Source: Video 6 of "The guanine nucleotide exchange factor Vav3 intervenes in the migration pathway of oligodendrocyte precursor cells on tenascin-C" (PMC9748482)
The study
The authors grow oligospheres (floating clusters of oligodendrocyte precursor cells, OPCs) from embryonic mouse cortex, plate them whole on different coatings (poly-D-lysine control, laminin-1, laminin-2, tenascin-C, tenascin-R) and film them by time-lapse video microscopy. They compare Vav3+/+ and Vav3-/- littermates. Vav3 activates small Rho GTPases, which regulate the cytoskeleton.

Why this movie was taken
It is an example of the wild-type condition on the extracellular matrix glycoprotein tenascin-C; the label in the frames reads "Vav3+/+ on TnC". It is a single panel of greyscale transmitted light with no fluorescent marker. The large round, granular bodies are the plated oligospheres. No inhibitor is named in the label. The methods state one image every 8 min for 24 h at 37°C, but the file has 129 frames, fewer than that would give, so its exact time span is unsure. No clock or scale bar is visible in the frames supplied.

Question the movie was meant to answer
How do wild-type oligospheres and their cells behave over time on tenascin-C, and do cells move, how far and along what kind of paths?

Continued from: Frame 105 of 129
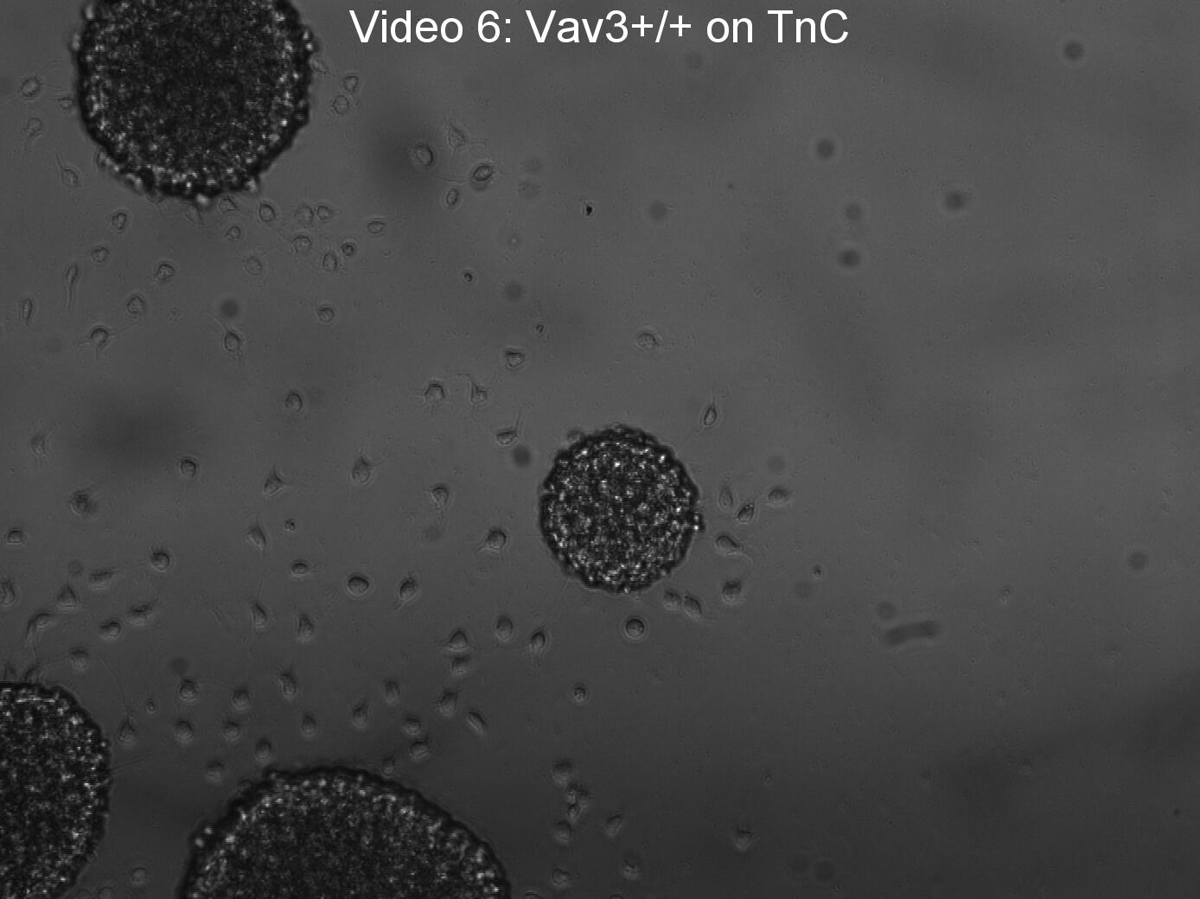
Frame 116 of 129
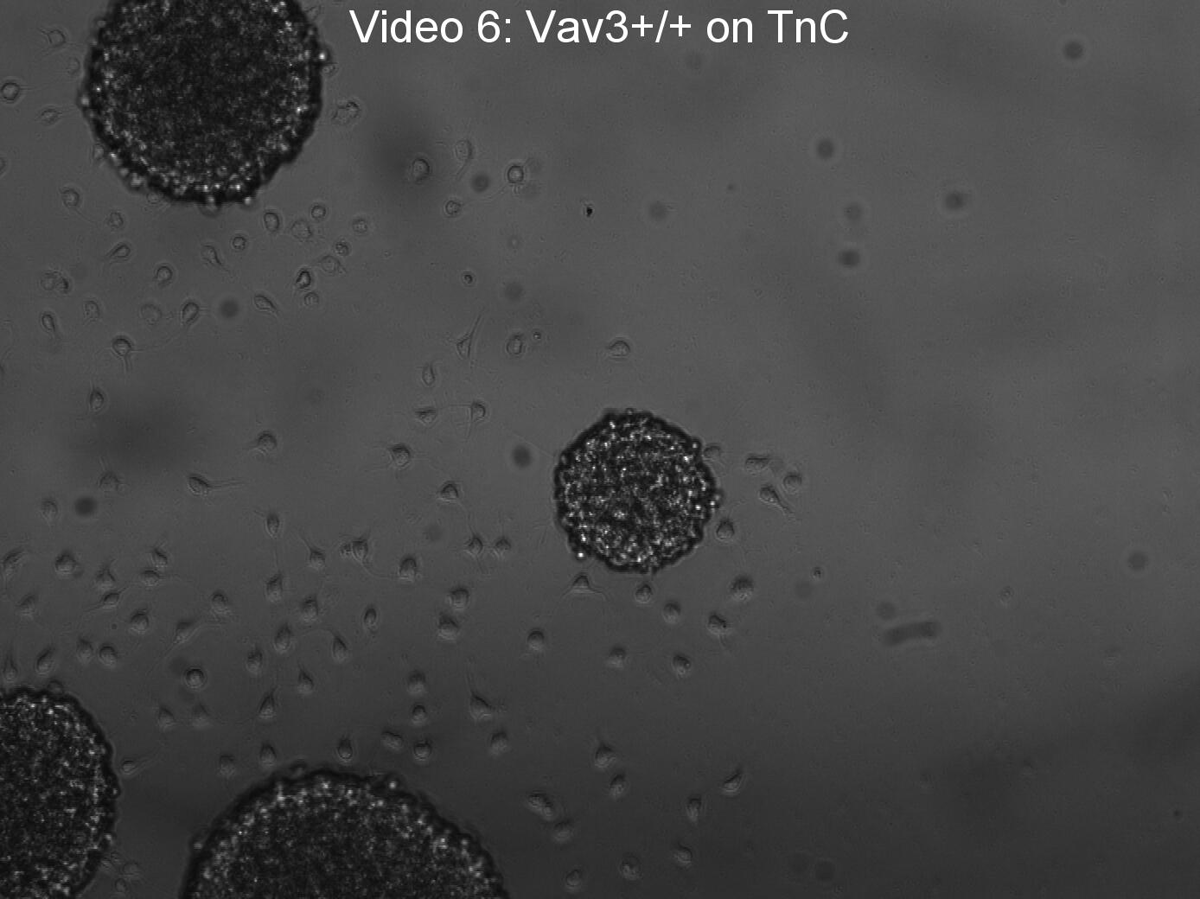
Most OPC contacts prove brief on tenascin-C, and forming a process toward a neighbour or parent sphere can redirect a cell. Below the small sphere, an emigrated OPC appears to turn back: a thin process links it to the rim, a neighbour joins from behind to form a short chain, and then its soma moves close to the sphere and the links disappear. Contraction along an adherent process would explain this, although cells swapping places is possible. The group beside the larger fused body also loosens into separate cells. Beneath the large sphere, by contrast, a few cells stay crowded together, so spacing is not universal.

Proliferation continues in the outgrowth. The rounded OPC below the small sphere is replaced by two adjacent cells that separate slightly. A second rounded cell in the gap becomes a doublet within a frame and then two cells. A third, beside the small sphere, rounds up by frame 110, is a doublet at 111 and two separated cells by 116. The repeated sequence makes mitosis much likelier than neighbours moving in.

OPCs fill more of the gap between spheres, while distant coating stays empty. The small sphere shifts about one cell length, so part of its widening gap below is passive.

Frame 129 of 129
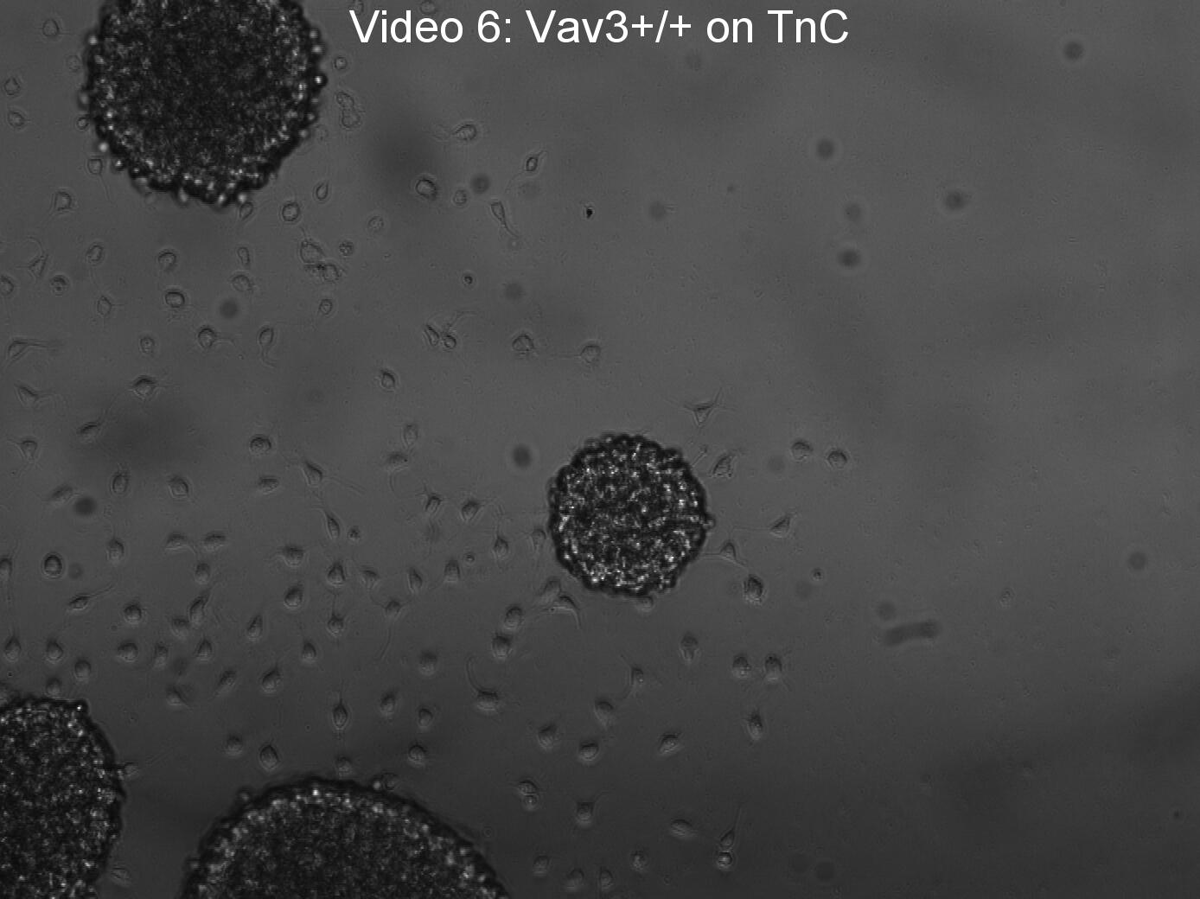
Proliferation keeps adding to the outgrowth. In the gap beside the small sphere, one emigrated cell rounds up with a sharp outline, becomes an elongated doublet and is then replaced by two separate cells. Slightly nearer the large sphere, another round cell gives way to two adjacent cells that move apart. Beside the large sphere a third rounds up by frame 120, is a doublet at 122, and its two products later extend processes and crawl, so cells resume migrating soon after division. Cell number outside the spheres therefore does not measure emigration alone. Loss occurs too: in the crowded group beneath the large sphere, a cell that had darkened breaks down into granular, dark remains, which suggests death.

Migration continues alongside. OPCs from the large sphere extend into the coating toward the fused bodies, so their outgrowths now overlap. Two cells beside the small sphere move roughly two cell lengths farther out, and long processes between gap cells appear and then mostly shorten, again suggesting transient contacts.

The spheres stay compact and the distant coating empty. Wild-type cells on tenascin-C therefore disperse individually and locally, along intermittent, sometimes reversing paths; Vav3's contribution requires comparison with the knockout.

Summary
Oligospheres balance cell-cell cohesion against traction on tenascin-C. At frame 1 cohesion dominates: the spheres are compact, without outgrowth. By frame 17 touching spheres are fusing and rounding, as adhesive, contractile aggregates do, and the first cells come off. Early attempts can fail: one returns to the fused mass (frames 19–20) and another is withdrawn under the large sphere (frames 28–32). By frame 33 (about 4 h if the 8-min interval applies, which is unsure) single cells fringe the fused bodies, and by frame 49 every sphere releases cells.

Cells often extend a thin process and then pull the soma after it, which suggests Rac-type protrusion followed by Rho-dependent contraction; neither is visible here. Grip seems unstable, since processes often retract and cells stall or turn back. From frames 61 to 105 the outgrowths widen and meet as a loose field of spaced cells. From frame 91 to 129 (about 17 h on the same assumption) emigrants repeatedly divide, and a few appear to die. The spheres never flatten or spread as sheets, so most cells remain cohesive while emigrants leave one by one.

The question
The movie answers this partly. Wild-type cells clearly move on tenascin-C: the coating around the spheres is nearly bare at frame 1, fringed at frame 33 and widely occupied at frames 105 and 129. Paths are individual, intermittent and mixed, even within one cell. The first OPC to leave the large sphere stalled (frames 38–61), went out and back (61–74), then advanced about five cell lengths (74–89). Another returned toward its sphere (frames 105–116). Dispersal stays local, and distant coating is still empty at frame 129.

Exact distances and speeds are not available without a scale bar and a certain time base. Drifting spheres, overlapping outgrowths and divisions blur each cell's origin. In the paper's single laminin-2 example of the same genotype, a sphere forms a dense radial corona by frame 33, whereas its tenascin-R example is sparse like this one. This suggests that the coating restrains outgrowth here, but single examples cannot prove it, and Vav3's contribution needs the knockout.

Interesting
First, the fused bodies shed a fringe by frame 33, while the isolated spheres lag. Fusion or size might promote release, or these spheres may simply have attached earlier. The lag is clear; its cause is uncertain, with few spheres. Plating size-matched single and paired spheres, with adhesion imaged at their base, would test it.

Second, emigrants stay spaced and their contacts are mostly brief (frames 89–129), though new sisters touch for a while and a few cells stay crowded beneath the large sphere. This suggests contact repulsion, but weak cell-cell adhesion outside the spheres would look similar. I am moderately sure of the pattern, less of the mechanism. Tracking velocity before and after contacts, compared with simulated non-interacting cells, would separate them.

Third, emigrants divide: several round up, become doublets and separate into two cells (frames 91–129), while others darken and shrink into granular bodies, as dying cells do. In other work OPC spacing combines migration, proliferation, death and contact repulsion (PMC8473979). I am confident of division, less of death. Imaging a histone reporter and a caspase dye, with EdU and OPC markers such as PDGFRα or NG2, would confirm division, death and identity.

